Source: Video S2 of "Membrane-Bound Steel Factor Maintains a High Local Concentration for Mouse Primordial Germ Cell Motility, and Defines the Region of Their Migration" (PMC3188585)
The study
The authors ask what the membrane-bound and soluble forms of the signal protein Steel factor each do for primordial germ cells, the precursors of eggs and sperm. They use the Steel-dickie mutation, whose allele makes only the soluble form, and film embryos of different genotypes in culture.

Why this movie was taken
It shows a heterozygous embryo (Steel d/+, one normal and one Steel-dickie allele), a littermate genotype for comparison with wild type and homozygous mutants. An E7.5 embryo was cut sagittally and one half cultured at 37°C. Germ cells carry Stella-GFP (green); the embryo itself appears in grey. Single panel, confocal microscope. The printed clock runs from 0 to 5.902 h over 60 frames, about 6 min apart (the methods say 5 min). Scale bar 100 µm. No embryo regions are labelled in the frames; the study follows germ cells in the allantois and the posterior end of the embryo.

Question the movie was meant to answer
How do the germ cells behave over about six hours in a heterozygous embryo, including whether, how far and in which direction they move, and how they are arranged relative to one another?

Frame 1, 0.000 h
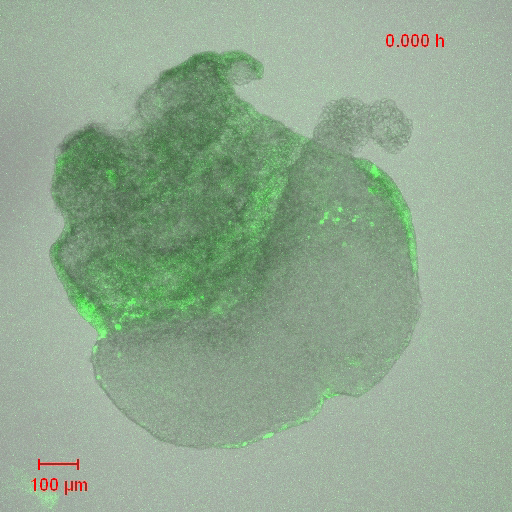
Primordial germ cells arise at the posterior end of the mouse embryo. Around E7.5 they normally lie near the base of the allantois, then move into the posterior endoderm that will form the hindgut. They carry the receptor Kit, and the somatic cells around them make its ligand, Steel factor, which in other work supports germ-cell survival (PMC12409985) and motility. Normal cells make a membrane-bound form, which acts on contact, and a form that is released. This Steel-dickie heterozygote should still make both, but with roughly half the normal capacity for the membrane-bound form. The film asks whether that is enough for normal germ-cell movement and spacing.

At the start, the clearest candidate germ cells are eight to ten compact, Stella-GFP-bright cells, loosely scattered over roughly 130 µm in the paler tissue, separate or in twos and threes. They probably mark the posterior side. A second row of bright spots runs for about 200 µm along the border between dense and pale tissue, but it starts at the opposite side of the embryo, where germ cells are not expected, and the wild-type film shows a similar bright patch at that corner. It is therefore more likely autofluorescent tissue, probably endoderm, than germ cells. The diffuse signal in the dense tissue and the continuous bright rims do not resolve into single cells either, so I would not count them. The frothy outgrowth could be allantois or extraembryonic membrane. One frame cannot show whether any cell is migrating.

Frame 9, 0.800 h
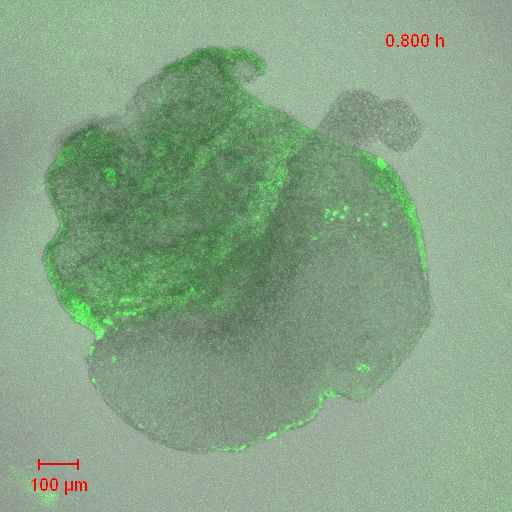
The half embryo is spreading in culture and carrying its germ cells with it, with no clear directed migration yet. Its pale side bulges outward by about 20-30 µm and the opposite edge by roughly 15-20 µm. This probably reflects relaxation of the cut tissue, flattening or growth. The scattered Stella-GFP cells drift about 10-30 µm toward the expanding edge, much as the neighbouring rim does, so most of this is passive transport. They stay separate or in small groups, with some local rearrangement, and show no sign of gathering into one cluster.

Along the dense-pale border, the bright spots become more elongated and line up in strands. A compact cell at the end near the rim appears to shift about 20 µm toward it, more than the adjacent tissue does, but a second bright spot beside it makes its identity uncertain. Active movement, tissue deformation or a changing focal plane could each explain this. Forty-eight minutes is too short to judge whether reduced membrane-bound Steel factor limits motility.

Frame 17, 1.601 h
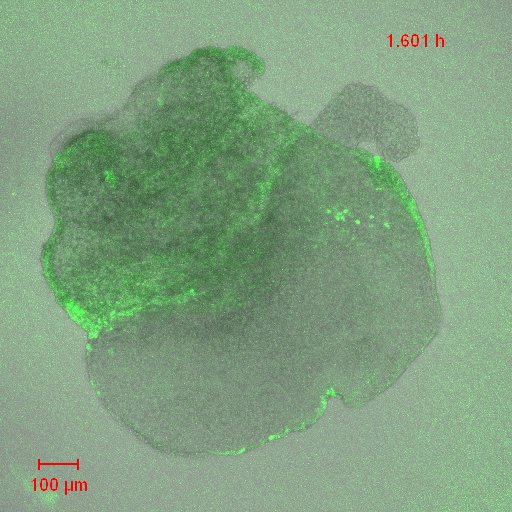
The scattered germ cells rearrange locally but make little net progress. The five or six Stella-GFP cells farthest from the rim start loosely spaced over about 50 µm, and by 1.6 h three of them form a tight knot about 25 µm across, with one clear cell about 20-25 µm from its centre; fainter members of the group dim, probably by leaving focus. The knot closes through shifts of only about 5-10 µm per cell. The cells nearer the rim stay separate and move only about 5-15 µm, while the pale tissue beyond them bulges outward by another 15-30 µm. The knot's closing is therefore not simple stretching. Active crawling and adhesion could produce it, but so could overlap in depth. This modifies my earlier remark that the cells showed no gathering: a small group now does.

Along the dense-pale border, bright spots blend into a more continuous strand, so individual cells cannot be tracked. A small bright group near the notch in the pale margin fades gradually, probably as it leaves the focal plane, though cell loss is possible. The frothy outgrowth rounds out and its tip bends toward the embryo, with no Stella-GFP cells evident in it.

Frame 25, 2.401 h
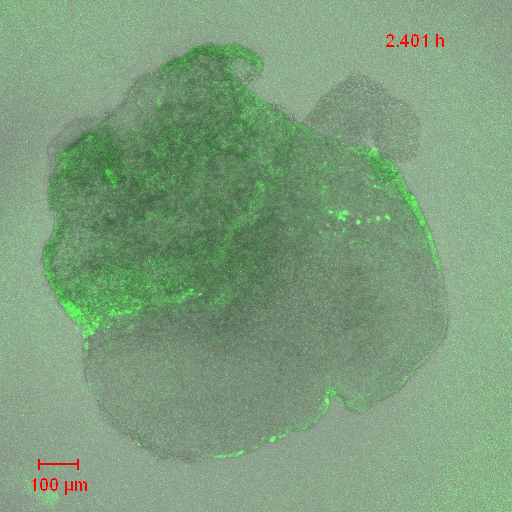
The germ cells now seem to move individually over short distances, without advancing as a group. Of the two Stella-GFP cells nearest the rim, the outer one shifts almost 20 µm toward the outgrowth side between 1.6 and 2.0 h, then nearly stops. Its neighbour moves about 15-20 µm toward the rim, with its clearest step after 2.1 h, so the gap between them narrows from roughly 45 to 25 µm. The next cell inward hardly moves. Such unequal steps fit poorly with uniform stretching and suggest intermittent crawling, although local tissue shear remains possible.

The knot persists and shifts only about 5 µm, which supports adhesion but does not exclude overlap in depth. A faint spot between the converging cells by 2.3 h may be another germ cell entering focus. The margin below the outgrowth pushes outward about 25 µm, carrying its bright spot, so that displacement is probably passive.

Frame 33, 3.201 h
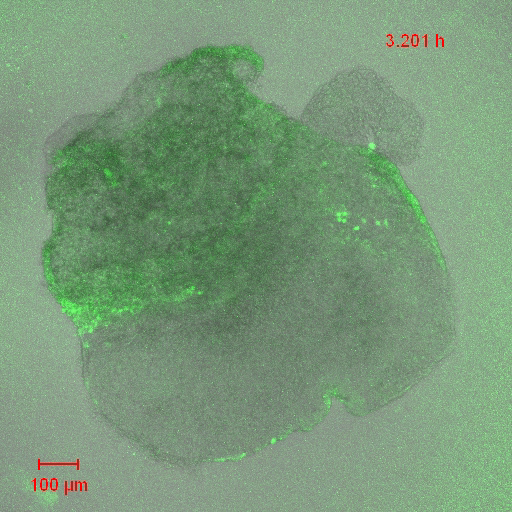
The germ cells nearer the rim shift a short way together, while the inner knot holds its place. The knot now resolves into about four Stella-GFP cells in a compact square that barely shifts over 48 minutes. Side-by-side cells make overlap in depth a weaker explanation for the knot and stable contact more likely, though adhesion is not proven. The separate cell beside it stays visible until about 3.0 h and then dims, probably by leaving focus; its loss is also possible.

Three rimward cells end up about 13-16 µm farther from the outgrowth, but not at the same time. The bright cell just rimward of the knot starts first and has covered more than half its distance by 2.9 h; the two nearest the rim move mostly after 3.0 h, and the outermost thereby partly undoes its earlier movement. The faint cell among them instead edges about 10 µm back toward the knot. The staggered timing and the one dissenting cell suggest intermittent crawling, but the common direction means that local tissue shear could explain much of this.

At the outgrowth's base, the bright rim spot becomes round and shifts about 15 µm outward. It could be a germ cell or a dying cell being shed. The pale margin still bulges by 15-20 µm, so tissue expansion continues without carrying the scattered germ cells outward.

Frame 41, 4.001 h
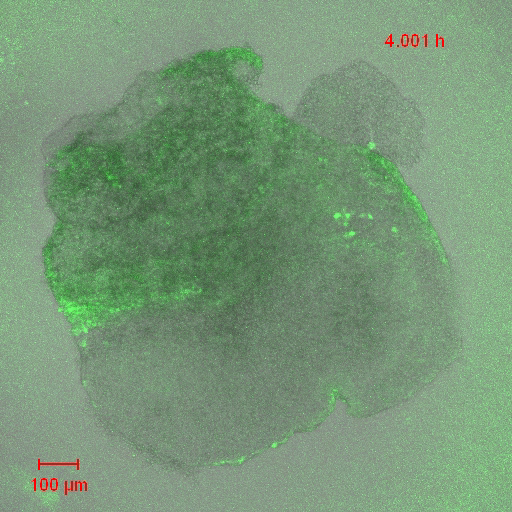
The germ cells are most likely crawling individually, and neighbours now head in opposite directions. The two Stella-GFP cells nearest the rim separate: the outer one moves about 25 µm rimward and away from the outgrowth, while its neighbour goes about 25 µm back toward the knot, nearing a fainter cell that shifts only about 10 µm. Their gap widens from roughly 20 to 70 µm over 48 minutes. The adjacent rim moves only a few micrometres, so uniform tissue stretching cannot explain this, though local shear or movement in depth may contribute.

The knot begins to open from about 3.3-3.5 h, leaving two bright spots about 25-30 µm apart and a smaller one between and beside them. The inner bright spot is probably two cells overlapping, because the two cells on that side of the square close onto each other first. I therefore overstated stable contact earlier; any adhesion is probably transient. The single cell next to the knot moves about 20 µm away from the outgrowth side, continuing its earlier course.

A separate spot between the scattered cells and the outgrowth shifts about 15 µm the other way, toward the outgrowth's base, and looks briefly elongated or double. It could be a germ cell. These excursions suggest that reduced membrane-bound Steel factor still permits motility here, but they show no shared direction, and normal speed needs the wild-type comparison. The round spot at the outgrowth's base stays put, giving no support for shedding.

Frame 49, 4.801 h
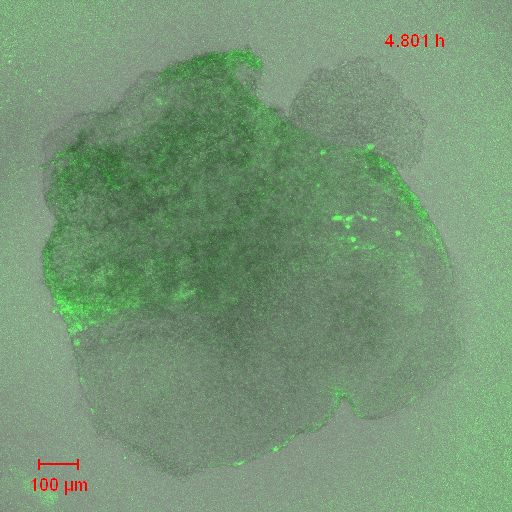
Most scattered germ cells pause and are probably carried by the tissue, but a few still act on their own. Most of these Stella-GFP cells shift only about 5-15 µm, all away from the outgrowth and slightly rimward. The two cells that had just separated stay about 70 µm apart, and the bright pair from the former knot stays about 30 µm apart. The nearby margin creeps outward by a similar amount, so passive drift explains this better than a shared migratory response. After the opposing excursions of the last interval, the pause fits intermittent motility, though waning vigour in culture is also possible.

The isolated spot nearer the outgrowth does not share this drift. It rounds up, brightens and moves about 15 µm the opposite way, toward the outgrowth's base, while the bright spot there stays put. If it is a germ cell, directed crawling is the likeliest explanation, with local tissue flow still possible.

The inner bright spot of the former knot lengthens from about 4.3 h and shows two peaks at 4.4 h, which fits two overlapping cells sliding apart. By 4.8 h the faint cell rimward of it trails a thin arc about 25 µm long toward the outgrowth and inner side; this could be a protrusion or a second cell in dim focus. Other faint spots sharpen beside the group, probably by entering focus rather than arriving.

The strand along the dense-pale border breaks, leaving a diffuse patch at its inner end, probably through tissue folding or a depth change.

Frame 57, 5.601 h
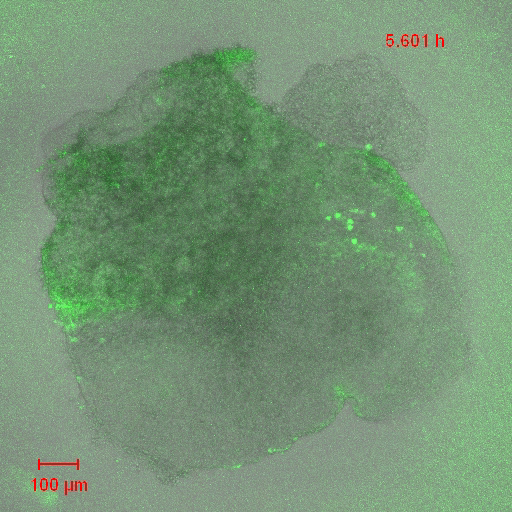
The germ cells resume small, independent rearrangements, still with no shared direction. The stretched knot spot resolves by about 5.0 h into two separate Stella-GFP cells, whose centres are about 20-25 µm apart by 5.6 h; the innermost shifts away from the rim. Two touching cells pulling apart would explain this, and it fits the four cells counted in the knot earlier, so division looks unlikely. Just beside them, two other cells close from about 20 to 15 µm and end up nearly in contact. Separation and approach within one small group suggest that contacts are made and broken.

The faint cell that had trailed an arc moves along it: its body shifts almost 30 µm toward the outgrowth and inner side, brightening until about 5.3 h and then dimming and stretching again. Extension followed by movement of the body is what crawling would look like, and makes the protrusion reading of that arc more likely, though a change of depth contributes to the brightness. It leaves its rimward neighbour, so their gap grows from about 25 to 45 µm. The two cells nearest the rim shift only about 10-13 µm toward the outgrowth, which passive tissue movement could explain.

The isolated spot near the outgrowth keeps its course, advancing another 20 µm to the border at the outgrowth's base while that border does not advance. Reduced membrane-bound Steel factor has therefore not frozen these cells, but most of the scattered group makes little net progress.

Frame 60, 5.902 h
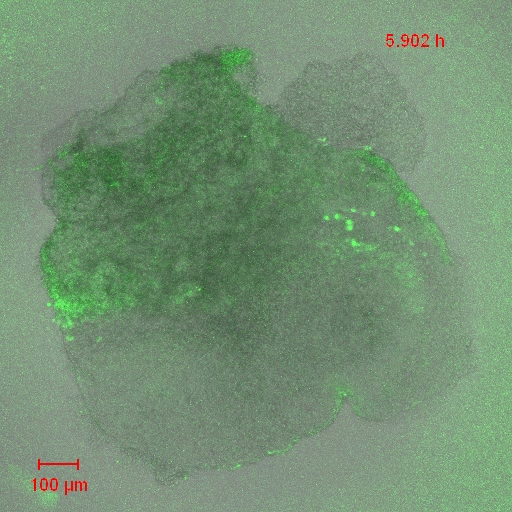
Most germ cells end the film in a quiet phase, moving little over these 18 minutes. The scattered Stella-GFP cells stay within about 5 µm of where they were, little more than measurement error. The touching pair remains in contact, and the two cells that separated earlier hold their gap of about 25 µm. This fits the pause-and-move pattern seen before, though waning vigour in culture remains possible.

The isolated spot is the exception. It changes shape, looks elongated or double, and advances about 15 µm across the border into the outgrowth's base. It could be a germ cell leaving the others behind, but its identity is unproven. The rounder spot at the outgrowth's base dims and flattens against the rim by 5.8 h, probably by tilting or leaving focus; its identity also stays unresolved. A small spot brightens inside the dense tissue with little displacement, so it more likely entered focus than migrated there.

Over six hours, most of this heterozygote's germ cells wander individually, making and breaking contacts without advancing together. One cell has nevertheless kept one course, about 55 µm away from the outgrowth since 2.4 h. One normal allele therefore appears to permit motility, but only the wild-type and homozygous films can show whether speed or direction is impaired.

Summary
Primordial germ cells carry Kit and respond to Steel factor from surrounding somatic cells, which in other work supports their survival (PMC12409985) and motility. This heterozygote should have about half the normal capacity for the membrane-bound form. At 0 h eight to ten Stella-GFP cells lie loosely over roughly 130 µm. The half embryo spreads from the start, so much of their early displacement is passive. By 1.6 h three cells form a knot, which has four by 3.2 h and opens from about 3.3-3.5 h. From 2.4 to 3.2 h three cells nearer the rim shift about 15 µm the same way, perhaps by shear. Between 3.2 and 4.0 h two neighbours move about 25 µm in opposite directions, the best sign of active crawling within the group. Most of the group then pauses until 4.8 h, while an isolated spot keeps moving toward the outgrowth. Between 4.8 and 5.6 h one faint cell moves almost 30 µm along an arc it had extended, and small separations and approaches follow nearby. The last 18 minutes are mostly quiet. At 5.9 h the group covers roughly 180 µm. Its centre has moved about 35 µm, mainly toward the rim, slightly less than the adjacent rim moved outward (about 45 µm), so little net group migration remains.

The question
The movie answers it partly. The scattered germ cells appear to move individually and intermittently, in steps of roughly 15-30 µm, with no lasting common direction. The frames at 3.2-4.0 h and 4.8-5.6 h show this best. One cell does persist: it travels about 55 µm away from the outgrowth between 2.4 and 5.9 h, mostly by 4.8 h. The cells remain a loose group: knotted at 1.6-3.2 h, then more dispersed with a few close pairs at 4.8-5.9 h. The bright row along the dense-pale border lies at the opposite side of the embryo and is probably not germ cells. Depth changes blur counts. In the study's wild-type film, which shows many more labelled cells, tracked cells moved a median of about 17 µm in 48 minutes, mostly in one direction along the rim, against about 10 µm here. One embryo each, without correction for tissue drift, makes this only a hint that movement here is slower and less directed.

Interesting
1. An isolated bright spot moves about 60 µm toward the outgrowth from 3.2 to 5.9 h and crosses into its base, while the border there does not advance. It can be followed almost frame by frame, and fainter from about 1.5 h, at about 25 µm per hour after 4.0 h. It could be a germ cell migrating directionally, perhaps astray. Confidence is moderate for the movement, since a little tissue flow goes the same way, and low for its identity. Full-depth tracking with a somatic nuclear marker, then Stella staining, would test it.

2. The knot forms and opens within about two hours, suggesting transient adhesion between germ cells. Confidence is moderate for the rearrangement and low for adhesion. Membrane-labelled imaging with E-cadherin staining or blocking would test it.

3. The outgrowth rises from about 130 to 210 µm and widens from about 250 to 370 µm, with no clear Stella-GFP cells inside it until the isolated spot reaches its base; only one faint spot rides outward near its base at about 1.9-2.8 h. Growth, fluid swelling or flattening could explain this. Confidence is high for the enlargement and low for its cause. Volume imaging, cell-division labelling and an allantois marker such as Tbx4 would separate these.

